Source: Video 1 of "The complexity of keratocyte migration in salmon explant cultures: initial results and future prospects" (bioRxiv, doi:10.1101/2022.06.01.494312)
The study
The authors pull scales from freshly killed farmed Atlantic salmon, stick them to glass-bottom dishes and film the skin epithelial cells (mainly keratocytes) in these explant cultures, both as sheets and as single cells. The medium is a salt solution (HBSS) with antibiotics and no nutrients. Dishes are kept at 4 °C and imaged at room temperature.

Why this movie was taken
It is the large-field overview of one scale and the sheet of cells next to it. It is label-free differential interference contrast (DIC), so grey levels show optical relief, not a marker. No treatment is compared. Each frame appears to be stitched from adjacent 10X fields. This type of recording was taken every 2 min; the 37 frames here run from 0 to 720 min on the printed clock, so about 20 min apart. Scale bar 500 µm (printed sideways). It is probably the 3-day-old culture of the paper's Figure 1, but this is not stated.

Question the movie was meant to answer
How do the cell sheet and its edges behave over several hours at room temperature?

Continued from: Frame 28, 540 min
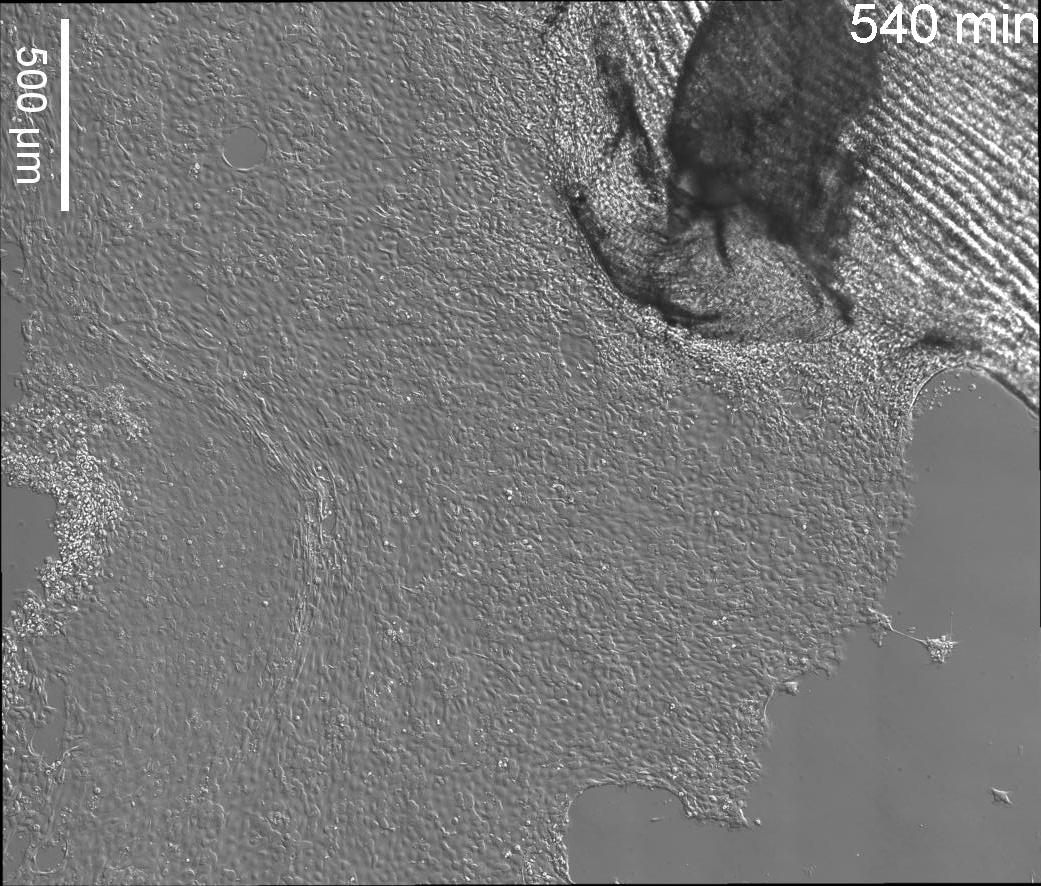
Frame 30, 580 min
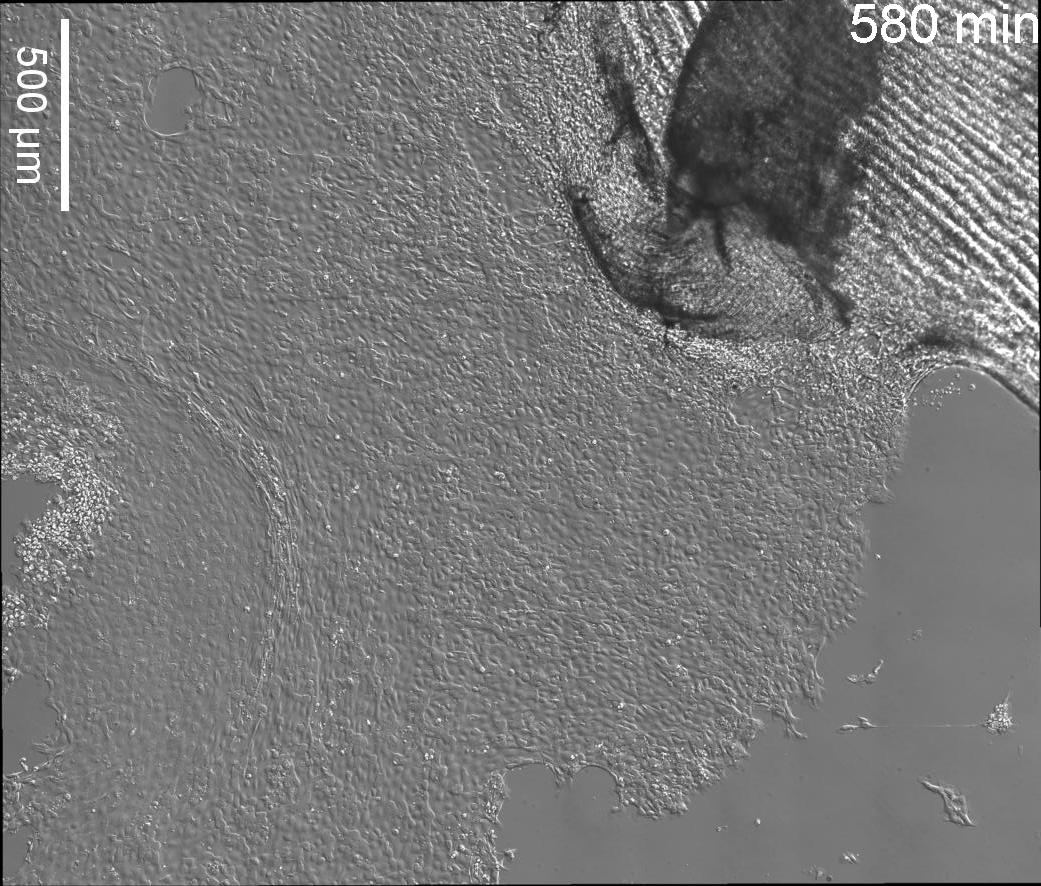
The sheet is still flowing off the flank toward the older front, and the drag now breaks links at both ends. The hole in the second wave travels another 220 µm (5-6 µm/min) and stretches to about 120 by 180 µm, so tension there still outpaces closure. The notch margin has left the field by 560 min. The band of elongated cells moves about 80 µm toward the crowded rim, and the thin tissue behind the rim about 40 µm; the tissue between them narrows, which supports compression against a slow rim. Beside the rim, a small gap widens into a bay.

The flank barely moves at the scale, where outflow makes good what streams away, but withdraws about 100 µm farther out and more in its bay. That bay becomes two smooth scallops around a cusp, suggesting taut edges pinned at one adhesion. The wandering cluster's contact proves brief: it heads away as the flank recedes, and by 580 min a few cells have separated from the sheet at the other end of a thread of about 300 µm. Probably their junctions with the sheet failed before the thread did.

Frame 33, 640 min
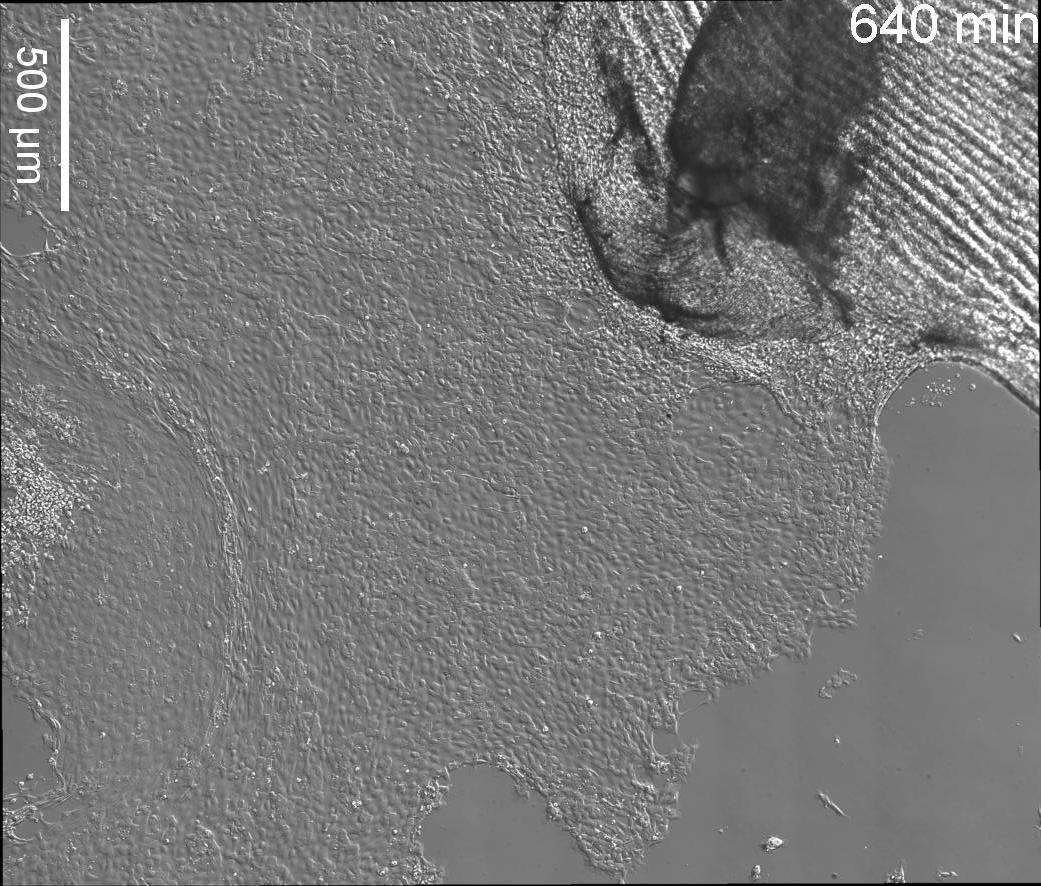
The sheet keeps flowing off the flank toward the older front, and it heals one tear while opening another. The second wave's hole shrinks to a faint remnant by 600 min and is gone by 620, so my view that tension was outpacing closure there did not hold. Crawling or edge contraction probably sealed it. A slit opens nearer the elongated-cell band by 600 min and widens as it drifts to the edge of the field, so strain probably shifts between sites.

The band moves about 100 µm and the thin tissue behind the crowded rim about 80 µm, so the tissue between them is still being squeezed, but less than before: the brake is starting to yield.

The outer flank withdraws up to 200 µm, while cells midway gain about 50 µm. Its two scallops merge into one smooth bay by 620 min, probably because the adhesion at the cusp released. At the scale, the margin pulls back into a taut arc of about 70 µm, and a thin patch beside dense tissue widens to about 250 µm. Scattered cells are still visible inside it, so it is a strongly flattened part of the sheet rather than a hole, and suggests that outflow lags behind the pull. The cluster's thread disappears by 600 min, and the cluster then leaves.

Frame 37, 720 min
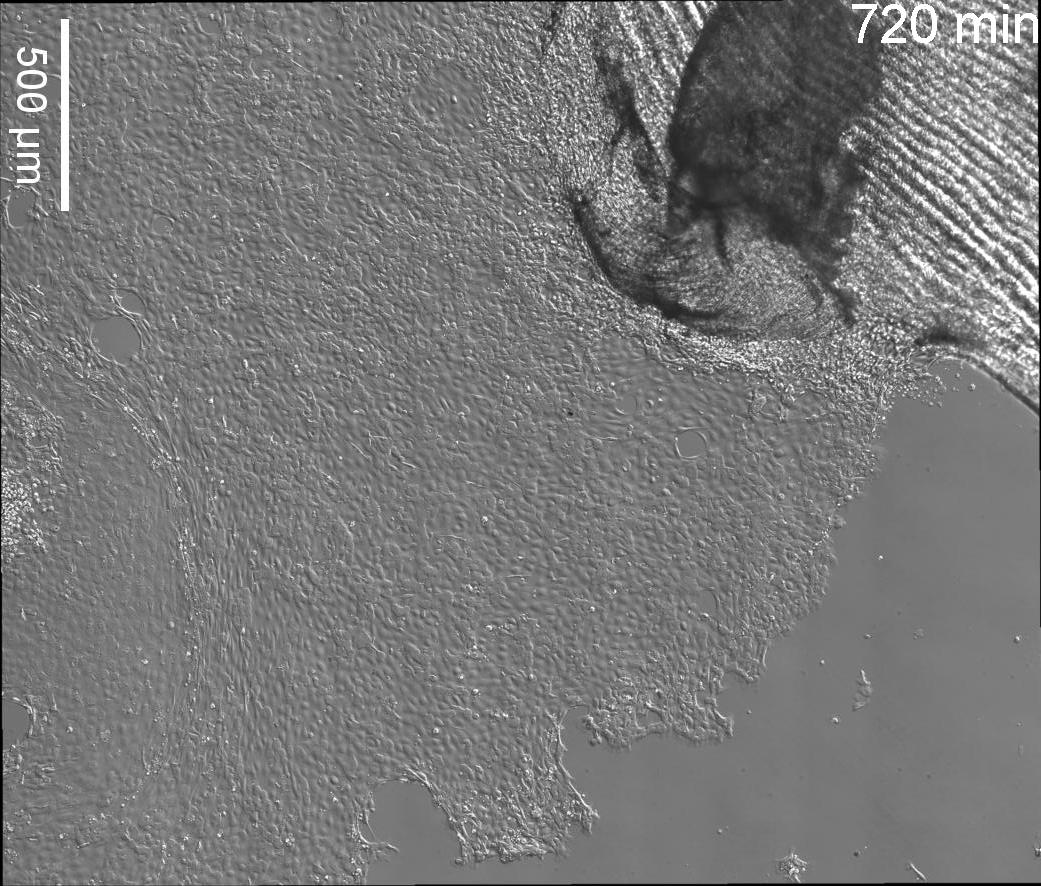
The sheet ends the recording still flowing off the flank and around the slow older front, with strain opening fresh holes inside it. The elongated-cell band moves about 120 µm outward and the thin tissue behind the crowded rim about 90 µm, while the streams around them still make 3-4 µm/min. Beside the band, where flow turns around the slow patch, a round hole appears by 700 min and widens to about 125 µm, with a cell strand separating it from a smaller one. Smaller round openings or very thin patches also appear by 720 min. Tissue is probably being stretched faster than cells can flatten or arrive to fill it.

The outer flank withdraws up to 190 µm in places, while its finger shortens and new bays form; midway, part of it gains over 100 µm. At the scale, cells fill part of the taut arc and reach the stranded round cells, so outflow has caught up along that margin. It still lags a little farther in: the thin patch persists, and a hole of about 80 µm has opened within it. Over 12 hours, this sheet neither simply spreads nor collapses: supply, crawling and contraction keep trading places locally.

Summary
A plucked scale's epidermis treats bare glass like a wound. Its keratocytes crawl out joined together, probably using actin-driven lamellipodia and myosin contraction, while junctions carry force between them. Local advance depends on crawling, supply from the scale, adhesion and tension.

The sheet behaves as a flow fed by the scale. Interior tissue streams outward at 4-6 µm/min throughout, often faster than the edges. The outer sheet advanced by 80 min, while its flank frayed. After 100 min the taut bare scale margin broke into lobes and released a second wave, which merged with the main sheet by 160-180 min and then moved at about 4-5 µm/min. Until 260 min the main stream first swirled, then ran obliquely toward the older front, leaving the far flank behind. From 260 to 440 min the flow fanned out and split around the older front, whose crowded rim and thin tissue behind it had nearly stopped; elongated cells lined the shear border. Between about 420 and 480 min the main stream swerved toward the older front, and the flank withdrew again. Interior holes opened; several closed within 20-80 min, while others were still open at 720 min.

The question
The movie answers this partly. The sheet stays motile and largely continuous for 12 hours, but its edges do not behave alike. The second-wave front advances persistently (180 and 440 min), the crowded older rim nearly stalls and later creeps at about 1 µm/min (440-720 min), and the outer flank withdraws, re-advances, then withdraws again (180, 440, 540 and 720 min). The tissue in view grew by about 2.2 mm² by 460 min, then shrank slightly. That growth is a minimum, because the fronts leave the field; outflow and cell flattening both seem to contribute. Bays, fingers, threads and detached clusters show that links fail locally, while merging fronts and closing holes show repair. One scale, without a temperature comparison, cannot show how typical this is or whether warming drives it.

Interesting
The sheet repeatedly tears and heals inside. Holes open where the flow diverges or shears, and one sealed as its sides met beside the slow patch. This suggests tension exceeding cell supply; closure may use crawling, compression or an actomyosin cable. I am confident that holes form and close, but unsure of the mechanism. Live actin imaging, traction force microscopy, laser cuts and myosin inhibition could separate these.

The second wave starts late, from a margin that had stayed taut for 100 min. Warming, or loss of a contractile edge, may have released stored cells. The delay is clear, its cause a guess. Varying the time at room temperature, cutting the margin and labelling cells on the scale would test it.

The older front becomes a brake: a compact mass of rounded cells with a thin, almost still patch behind it, past which the rest of the sheet flows. I am confident in the speed difference, less in why the cells round up or whether rim or patch holds. In other fish keratocyte sheets some cells ride on neighbours without adhering to the glass (PMC8918985), so poor adhesion is one candidate. Interference reflection imaging, viability and junction staining, and removal of the rim could test this.

